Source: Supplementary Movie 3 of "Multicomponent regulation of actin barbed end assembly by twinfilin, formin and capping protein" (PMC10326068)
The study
The authors use purified proteins, without cells, and microfluidics-assisted TIRF microscopy to test how a formin (mDia1), capping protein (CP) and twinfilin (mTwf1) act together at the barbed end of actin filaments.

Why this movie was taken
It is the CP plus twinfilin condition, to compare with profilin-actin alone and with CP added. Formins anchored on the coverslip nucleate filaments from 1 µM actin (15% Alexa-488 labelled, shown in cyan) with 0.5 µM profilin. Unlabelled actin (1 µM) with 4 µM profilin follows, then 0.2 µM unlabelled actin, 0.7 µM profilin, 50 nM CP and 1 µM mTwf1. Only the labelled actin is visible; formin, CP, twinfilin and newly added actin are not. Subunits added at the anchored end push the labelled segment along the flow; a filament that leaves its formin is carried off. Which solution is flowing in each frame is not labelled. One panel; the clock reads 00:00 to 05:55 (apparently min:s), 72 frames, about 5 s apart. Scale bar 5 µm.

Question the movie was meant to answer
How do the labelled segments move, and how long do filaments stay attached, with CP and twinfilin both present?

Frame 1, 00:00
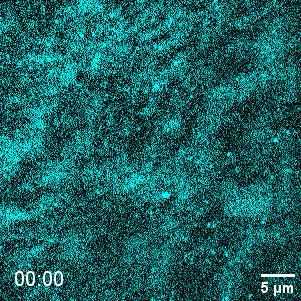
The system is a filament-end machine rebuilt from purified proteins. mDia1 formins are fixed to the coverslip, and each can nucleate an actin filament and then stay on its barbed end, adding subunits while holding on. Their FH1 domains recruit profilin-actin, and the FH2 dimer steps along with the growing end. Because the barbed end is anchored, new subunits enter at the formin and the older labelled actin is pushed downstream by the flow. Capping protein normally blocks the barbed end. Other work shows that it can join formin there in a "decision complex," which stalls growth and weakens both proteins' grip (PMC4660045, PMC4660058). Twinfilin binds barbed ends and capping protein, so two outcomes are open: it could hasten formin's departure, with segments that stop advancing and then wash away, or it could strip capping protein and let formin go on, with segments that keep moving.

At this moment no filament can be resolved. The labelled actin appears as a diffuse, uneven haze, probably monomer in solution during or near the nucleation step, although the contrast may be stretched over a dim field. A few compact spots stand out, the brightest just below mid-field. These could be very short filaments on formins or actin stuck to the glass; only later elongation along the flow can tell them apart.

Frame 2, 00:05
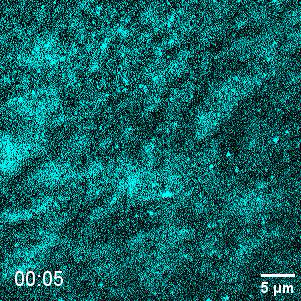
The labelled actin still has not formed a resolvable filament, so this interval shows no formin-driven elongation yet. Two populations do separate by their behaviour. The diffuse haze rearranges within five seconds, as expected if it comes mostly from unbound actin moving through the chamber, although noise in a dim field adds to it. The brightest compact spot, just below mid-field, and two fainter ones nearer the right side hold their positions, so that actin is probably bound at the surface.

Holding still does not show that a formin is underneath. From other work, mDia1 supplied with about 1 µM profilin-actin adds tens of subunits per second, roughly half a micrometre in five seconds, which is barely detectable here. The brightest spot looks slightly drawn out, but no more than the noise allows. These spots could be young filaments or actin adsorbed to the glass, and CP and twinfilin effects cannot be judged yet.

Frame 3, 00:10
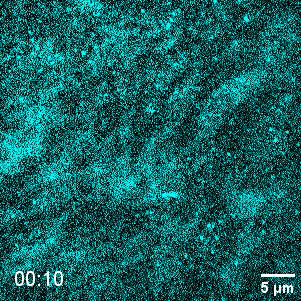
The brightest surface-bound spot is now behaving like a young filament. Between 00:05 and 00:10 it has stretched into a short rod about 2.5 µm long, with its left end nearly fixed and its right end roughly 1 µm farther on. That is on the order of 60 to 70 subunits per second, with a large error over one short interval, but in the range known for mDia1 with profilin-actin. This makes adsorbed actin a poor explanation for this spot, and the slight elongation noted at 00:05 was probably real.

The formin is probably at the fixed end, inserting subunits there while flow carries the pointed end rightward, though the insertion site is invisible in a uniformly labelled rod. Labelled growth and persistent haze fit the nucleation solution still being present. The fainter spots have not clearly lengthened, so their identity stays open. Nothing yet reports on CP or twinfilin.

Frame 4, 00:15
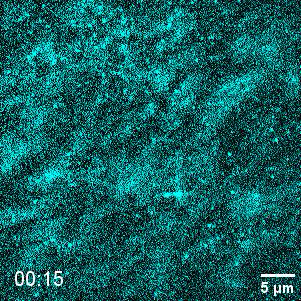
The filament is probably still elongating from its fixed end. Its left end has stayed put since 00:10, while its right end now tapers off about 3.5 to 4 µm away, up from about 2.5 µm. That would be 1 to 1.5 µm in five seconds, roughly 75 to 110 subunits per second. The downstream tip fades into the haze, so this agrees with the last interval within error and does not show acceleration. An anchored end with a lengthening downstream arm is what a formin holding the barbed end would produce.

The filament looks dimmer and patchier than before, which more likely reflects its free part swinging out of the thin TIRF layer than subunit loss. The fainter spot near the lower right persists without lengthening, so it is either a stalled or very short filament or actin stuck to the glass. The haze of labelled actin remains, so nucleation is probably continuing, and CP and twinfilin cannot yet be assessed.

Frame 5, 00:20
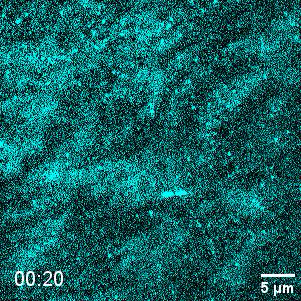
The filament is still attached and probably still growing. Its upstream end has not moved, while its downstream tip now fades out roughly 4 to 4.5 µm away. Measured from 00:10, that is about 1.5 to 2 µm in ten seconds, or some 55 to 75 subunits per second. The gain since 00:15 alone is only about half a micrometre, too close to the error to call a slowdown, and the upper end of my previous rate estimate was probably too high.

The filament's brightness has recovered along its length, which fits its free arm swinging back into the TIRF layer and argues against subunit loss. A narrow dim gap divides it; with 15% labelled actin this could be a chance sparse stretch or a brief bend away from the glass. A break is less likely, since flow should carry the downstream piece off. If the gap is built into the filament, insertion at the formin should push it downstream.

The persistent haze suggests labelled actin is still present, so this gives no test of CP or twinfilin.

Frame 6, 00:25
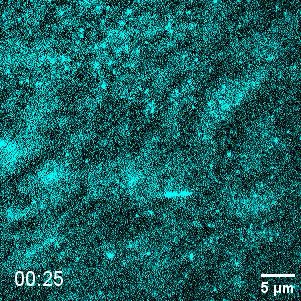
The filament remains held near its original position, so the formin has probably kept its barbed end, but growth over these five seconds is not resolved. The bright part is still about 4 µm long, and its downstream edge has advanced by roughly half a micrometre, no farther than the faint tip already reached at 00:20. The dim gap no longer divides the filament. That weakens the idea of a fixed sparse stretch or a break, and favours a brief bend away from the glass or noise.

The upstream edge now appears a few tenths of a micrometre farther downstream. Unlabelled actin entering at the formin would produce such a shift by pushing the labelled segment away, but so would a dim or wobbling end. The haze argues against complete exchange of the labelled solution. A widening displacement would support insertion of unlabelled subunits.

Compact spots below the filament may be new nuclei or adsorbed actin. CP and twinfilin effects remain untested.

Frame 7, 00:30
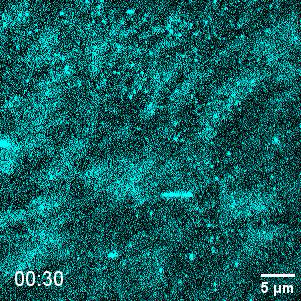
The filament is still held by its upstream end, and that end is back where it was before 00:25. The shift I noted then has reversed, so it was probably a dim or wobbling end rather than unlabelled actin inserted at the formin. Subunits added there would push the labelled segment steadily away.

The filament is now evenly bright and about 4.7 µm long, but its downstream tip has hardly moved since 00:25. Net growth since 00:20 is about half a micrometre at most, or under 20 subunits per second, well below the earlier rate. The formin may have slowed or paused, or the thin end may be lifting out of the TIRF layer. The persisting haze of labelled actin makes a CP-induced stall a premature reading.

The lower-left spot has held its place and now looks slightly drawn out along the flow, making it a candidate young filament. The neighbouring spot to its right stays compact, so it may be adsorbed actin.

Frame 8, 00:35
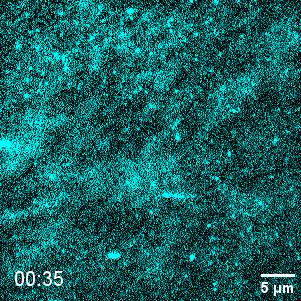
The lower-left spot is now behaving like a second young filament. It is brighter and has gone from about 1.5 to 2 µm long, with its upstream end fixed and the gain on the downstream side, as expected if a surface-held formin is inserting labelled subunits. The gain is only about half a micrometre, or very roughly 35 subunits per second, so the direction is more convincing than the rate. The compact spot to its right has brightened without clearly lengthening, so its identity stays open.

The first filament is still held at its upstream end. Its downstream half has faded and tilts slightly, with a faint tip perhaps 0.4 µm farther on. This favours the free arm lifting out of the TIRF layer, which makes the apparent slowdown at 00:30 less trustworthy as a formin pause. With haze and labelled growth both continuing, nucleation conditions probably persist, and CP and twinfilin remain untested.

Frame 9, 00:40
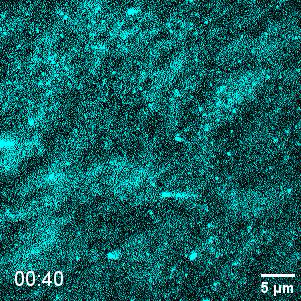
The first filament is still held at its upstream end and is probably still growing slowly. Its labelled arm now fades out roughly 5 to 5.5 µm downstream, at most half a micrometre beyond the last tip. From about 2.5 µm at 00:10, that averages some 30 to 40 subunits per second, so my early estimates of 60 or more were probably inflated by the faint, wobbling tip.

The lower-left spot did not lengthen further. It remains just under 2 µm with a ragged downstream end, so calling it an elongating filament was premature; a slow formin, a lifted tip or adsorbed actin could all explain it.

Near the top, a spot has stretched along the flow from about 1 to 1.5 µm, making it a candidate nascent filament, and the small mid-field spot also looks slightly drawn out. Each needs another interval to confirm. No upstream gap opens behind the labelled actin, so unlabelled insertion, and hence CP and twinfilin action, is not yet evident.

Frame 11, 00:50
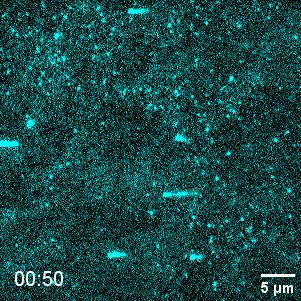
The labelled actin solution is probably now being washed out, while surface-held formins have produced several clear filaments. The haze persists at 00:45 but falls sharply by 00:50 as the filaments stay bright, so free monomer is leaving rather than bound actin.

The lower-left filament lengthens downstream from about 1.8 to 2.9 µm over ten seconds and the top one from about 1.7 to 3.1 µm, each with its upstream end nearly fixed. That is roughly 40 to 50 subunits per second, as expected of mDia1 with profilin-actin. Another filament has been growing into view at the left edge, its anchored end still outside the field and its tip now almost 3 µm in. The lower-right and mid-field spots also stretch along the flow. At the lower right a filament is therefore probably growing, so adsorbed actin alone no longer explains it, although a bright compact part still sits at its upstream end. My retreat on the lower-left filament also looks wrong.

The first filament gains little. Its upstream edge sits perhaps 0.25 µm farther downstream, which could be the first unlabelled insertion, but a similar shift reversed earlier. CP and twinfilin effects are still not evident.

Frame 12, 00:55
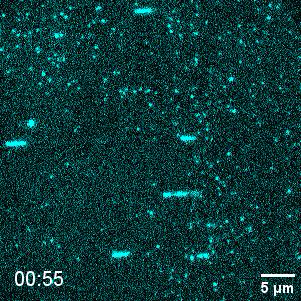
Formins are now inserting unlabelled actin, pushing the labelled segments downstream as intact blocks. The haze has cleared further. Both ends of the top segment advance by 0.7 to 0.9 µm with little length change, and the mid-field and lower-right segments shift about as far. The lower-left one moves only about 0.5 µm. A segment at the left edge advances about 1.1 µm, bringing its upstream end into view. As the lower-right segment moves off, a compact spot stays behind in its original place, so part of the signal there was actin held at the surface beside a growing filament.

These shifts correspond to roughly 40 to 80 subunits per second, consistent with mDia1 using profilin-actin. Detached filaments would probably be swept off much faster, so invisible new actin likely still tethers them. Such rapid movement favours the unlabelled growth step, before CP and twinfilin arrive.

The first filament does not join in. Its upstream edge stays put, so the 0.25 µm shift at 00:50 was probably not insertion. Its formin may have paused, or the filament may be stuck to the glass.

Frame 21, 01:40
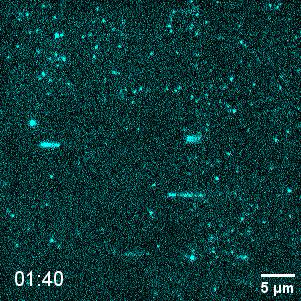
The formins that are still inserting unlabelled actin slow down together, probably because the solution has switched from 1 to 0.2 µM actin with CP and twinfilin. Until about 01:10, the left-edge, top and lower-right segments advance without lengthening at 0.2 to 0.25 µm/s, roughly 70 to 95 subunits per second. From about 01:20 to 01:25 they creep at about 0.03 to 0.07 µm/s. A fivefold drop in actin could explain most of this, so it is not yet evidence that CP has stalled them.

The mid-field segment stops by about 01:00 and the lower-left one by 01:10, before the shared slowdown, so paused formins or sticking to the glass are likelier than CP. The first filament crept about half a micrometre before halting, so calling it immobile was too strict.

No departure is certain: the top segment is nearly invisible at 01:40, but it faded and returned earlier, probably by leaving the TIRF layer.

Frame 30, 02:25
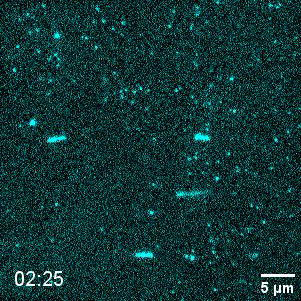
Most formins are still inserting unlabelled subunits, but slowly, as expected after the drop to 0.2 µM actin, so CP has not stalled them all. The first, mid-field, lower-left and lower-right segments each creep downstream by about 1.2 to 1.5 µm without clear lengthening, roughly 10 to 15 subunits per second. The first filament hardly moves until 01:55, then advances steadily, so my earlier idea that halted filaments were stuck to the glass now looks wrong, at least as a lasting state; their formins more likely paused and resumed.

Two filaments behave differently. The left segment gains nearly 1 µm by about 02:00 and then almost stops, while the top one stays in place throughout. CP joining formin in a decision complex could cause such unsynchronised stalls, but so could ordinary pausing or surface contact. Twinfilin's contribution cannot be separated here.

No departure is evident. The top segment returned after 01:40, confirming that it had only dimmed, and its renewed faintness at 02:25 is not evidence of release.

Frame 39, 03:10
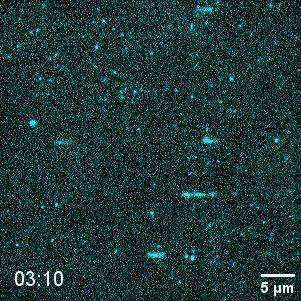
The formins are still holding their filaments and inserting unlabelled actin at the slow rate, so any stall of individual ends has been reversible so far. The lower-left segment advances about 1.7 µm over 45 seconds and the mid-field one about 1.1 µm, roughly 9 to 14 subunits per second, without lengthening. The top segment, stationary through the last interval, moves downstream by more than 1 µm, and the left one gains about 1 µm, mostly after 02:55. Their recovery leaves both of my earlier explanations open. CP can leave a decision complex with formin still attached, though without twinfilin the complex usually lasts about three minutes (PMC4660045), longer than these pauses of roughly a minute; twinfilin might shorten it. Ordinary pausing or brief surface contact needs no CP at all and is the simpler reading.

The first filament moves about 0.6 µm by 02:40, then barely for 20 seconds, and gains only about 0.8 µm in all.

No departure is established. The lower-right segment advances but is almost lost at 03:10, probably lifted from the TIRF layer. If CP and twinfilin have arrived, they have not yet caused widespread release.

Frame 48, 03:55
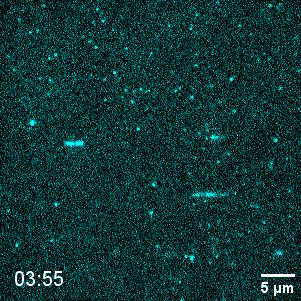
Most formins are still adding unlabelled subunits at the slow rate, and although two filaments drop out of sight, nothing yet shows that they have been released. The first segment advances about 1.6 µm, and the left one about 1.4 µm, roughly 11 to 13 subunits per second without lengthening, so the first filament's slow progress last time was another reversible pause. The mid-field segment gains somewhat less, about 0.8 to 0.9 µm. This is at or somewhat below the rate expected from the fivefold actin drop, so these ends are not durably stalled by CP.

The lower-left segment creeps about 1.5 µm by 03:50, dimming at the end, and is missing or barely traceable at 03:55. The top one advances about 1.2 µm by 03:40, then is unseen from 03:50. Release would be this abrupt once formin lost the barbed end, with flow removing the filament, and CP could cause it, with or without twinfilin. Lifting from the TIRF layer is the likelier reading, because the top segment has faded and returned before, and the lower-left one dimmed before it vanished instead of halting. The lower-right segment, faint at 03:10, has returned farther downstream.

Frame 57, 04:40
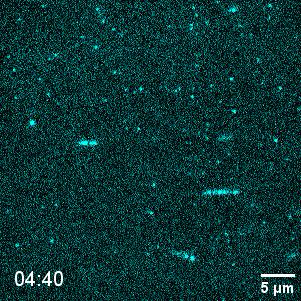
The formins are still holding all six followed filaments and inserting unlabelled actin almost without hindrance. The left segment moves downstream about 2 µm, the first about 1.5 µm and the mid-field one about 1 µm, without lengthening: roughly 8 to 17 subunits per second, and for the left and first segments close to a fifth of the rate in 1 µM actin. The lower-right segment also advances, to the field edge.

Neither filament lost from sight at 03:55 had left its formin: the lower-left segment is back by 04:00 and creeps on until it meets a surface-bound spot, and the top one also returns. Even the first segment nearly vanishes at 04:25 and recovers, so these disappearances are probably filaments lifting out of the TIRF layer.

If CP and twinfilin are present, this persistence argues against twinfilin hastening formin's departure under these conditions. Twinfilin may instead strip CP from the decision complex, letting formin resume. Late arrival of the proteins would look the same, and the CP-only condition is needed to separate these.

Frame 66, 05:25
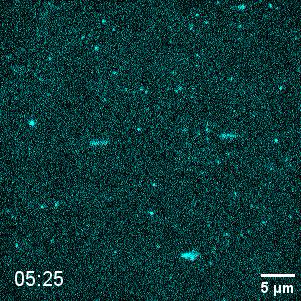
The formins are still inserting unlabelled subunits at the slow rate, with no shared stall. The left segment moves about 1.7 µm downstream in 45 seconds and the top one just over 1 µm. The mid-field one gains only about 0.4 µm and hardly moves after 05:00, so its formin has probably paused while the others continue. The lower-left segment keeps advancing, its upstream end by about 1.5 µm, so its apparent shortening and brightening come from sliding over the surface-bound spot, which does not block it. Most are thus adding roughly 10 to 14 subunits per second.

The first filament moves about 1.5 µm by 05:20, when it is clearly visible, then is missing at 05:25. Release from formin, by CP with or without twinfilin, would look this abrupt, but this filament has nearly vanished and recovered before, so one frame cannot settle it. The lower-right segment is lost at the field edge, where growth would carry it out of view anyway; neither loss yet counts as a measured departure.

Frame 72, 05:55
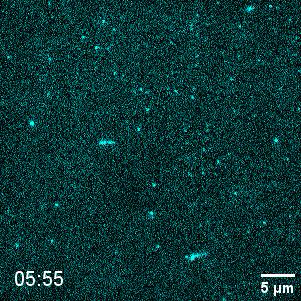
The formins keep inserting unlabelled subunits to the end of the movie, without a durable stall. The left and top segments each move about 1.2 µm downstream in 30 seconds, and the lower-left one roughly 0.7 to 1.1 µm past its surface-bound spot. The mid-field one, almost halted before 05:25, gains about 0.9 µm by 05:45, so its pause was reversible too. That is about 10 to 17 subunits per second, the pace expected from the fivefold actin drop alone.

The first filament is back at 05:30 and still advancing until 05:50, so its loss at 05:25 was not release. It and the mid-field segment are unseen at 05:55, but such blinking has repeatedly been movement out of the TIRF layer.

Assuming CP and twinfilin are present, this steady growth gives no sign that twinfilin speeds formin's departure. Biochemical work reports that mammalian twinfilin displaces CP from barbed ends, only weakly alone but far faster together with formin (PMC12746075), which would leave formin free to elongate. The movie fits that but cannot show it, because neither protein is visible. In the CP-only condition most segments instead vanish for good, which is the contrast that points to twinfilin.

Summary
MDia1 fixed to the glass nucleates an actin filament, holds its barbed end and inserts subunits there, so flow carries older actin downstream. At 00:00–00:45, labelled monomer formed a haze while bound spots grew into filaments, the first by 00:10 and others after about 00:35. The haze fell sharply by 00:50. From 00:55 several labelled segments advanced as blocks, showing invisible insertion at roughly 70–95 subunits per second until about 01:10. Around 01:20 the still-moving segments slowed together, probably because 0.2 µM actin with CP and twinfilin had arrived. Individual ends paused for up to about a minute, then resumed. From about 02:05 to the end the six formins averaged roughly 9–15 subunits per second while in view. The disappearances at 03:55 and 05:25 were reversed when the filaments reappeared. Other work reports that twinfilin displaces CP from barbed ends, much faster together with formin (PMC12746075), leaving formin to elongate. This movie fits that mechanism without showing it.

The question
Largely answered, for few filaments. Assuming CP and twinfilin were present after about 01:20, the labelled segments moved slowly but persistently, and no durable stall was seen. From 03:10 to 05:55, the left, top and lower-left segments advanced about 6–7 µm, or 13–16 subunits per second on average, near one-fifth of the earlier fast rate. The profilin-actin movie gives about the same slow rate, roughly 9–17 subunits per second, so any inhibition here is too small to see. The left, top and lower-left segments stayed attached to 05:55, the first and mid-field ones were seen until about 05:50 and 05:45, and the lower-right one reached the field edge, so no departure is confirmed and no lifetime can be measured. With CP alone, of five segments still moving when growth slowed, three vanished for good inside the field (at about 01:40, 02:05 and 05:10), a fourth was lost close to the field edge, and one lasted to the end; two stationary filaments were lost as well. Published rates predict this: 50 nM CP should reach an anchored formin-held end within a few minutes, and the filament then usually leaves its formin within minutes (PMC4660058). The contrast suggests that twinfilin protects formin's hold, but it rests on about six filaments per condition, one field each, and an inferred time of solution arrival.

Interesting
1. Filaments advanced faster in unlabelled actin (about 70–95 subunits per second at 00:55–01:10) than they lengthened in labelled actin (about 30–50), although both were 1 µM. Extra profilin may deliver more actin through FH1, or the label may slow incorporation. The fast rate also exceeds the 45 or so published for 1 µM actin and 4 µM profilin (PMC4660058), so profilin may not be the whole story. Moderately sure; faint tips bias the early rate. Test: vary profilin and label fraction separately.

2. Individual formins paused at different times, some before the shared slowdown. Similar pauses, lasting some 40–60 seconds, occur in the profilin-actin movie, so CP is not needed for them. Closed FH2 states or surface contact could cause them. Sure of the pauses, unsure of the cause. Test: compare pauses on better-passivated glass and image labelled CP, to learn whether any pause here is a decision complex cut short by twinfilin.

3. The left segment stayed about 2.5–2.7 µm long from 03:10 to 05:55, suggesting little pointed-end loss even with twinfilin. The top segment looked shorter, perhaps only lifted. Low to moderate confidence. Test: track length with stronger labelling, with and without twinfilin or cyclase-associated protein.

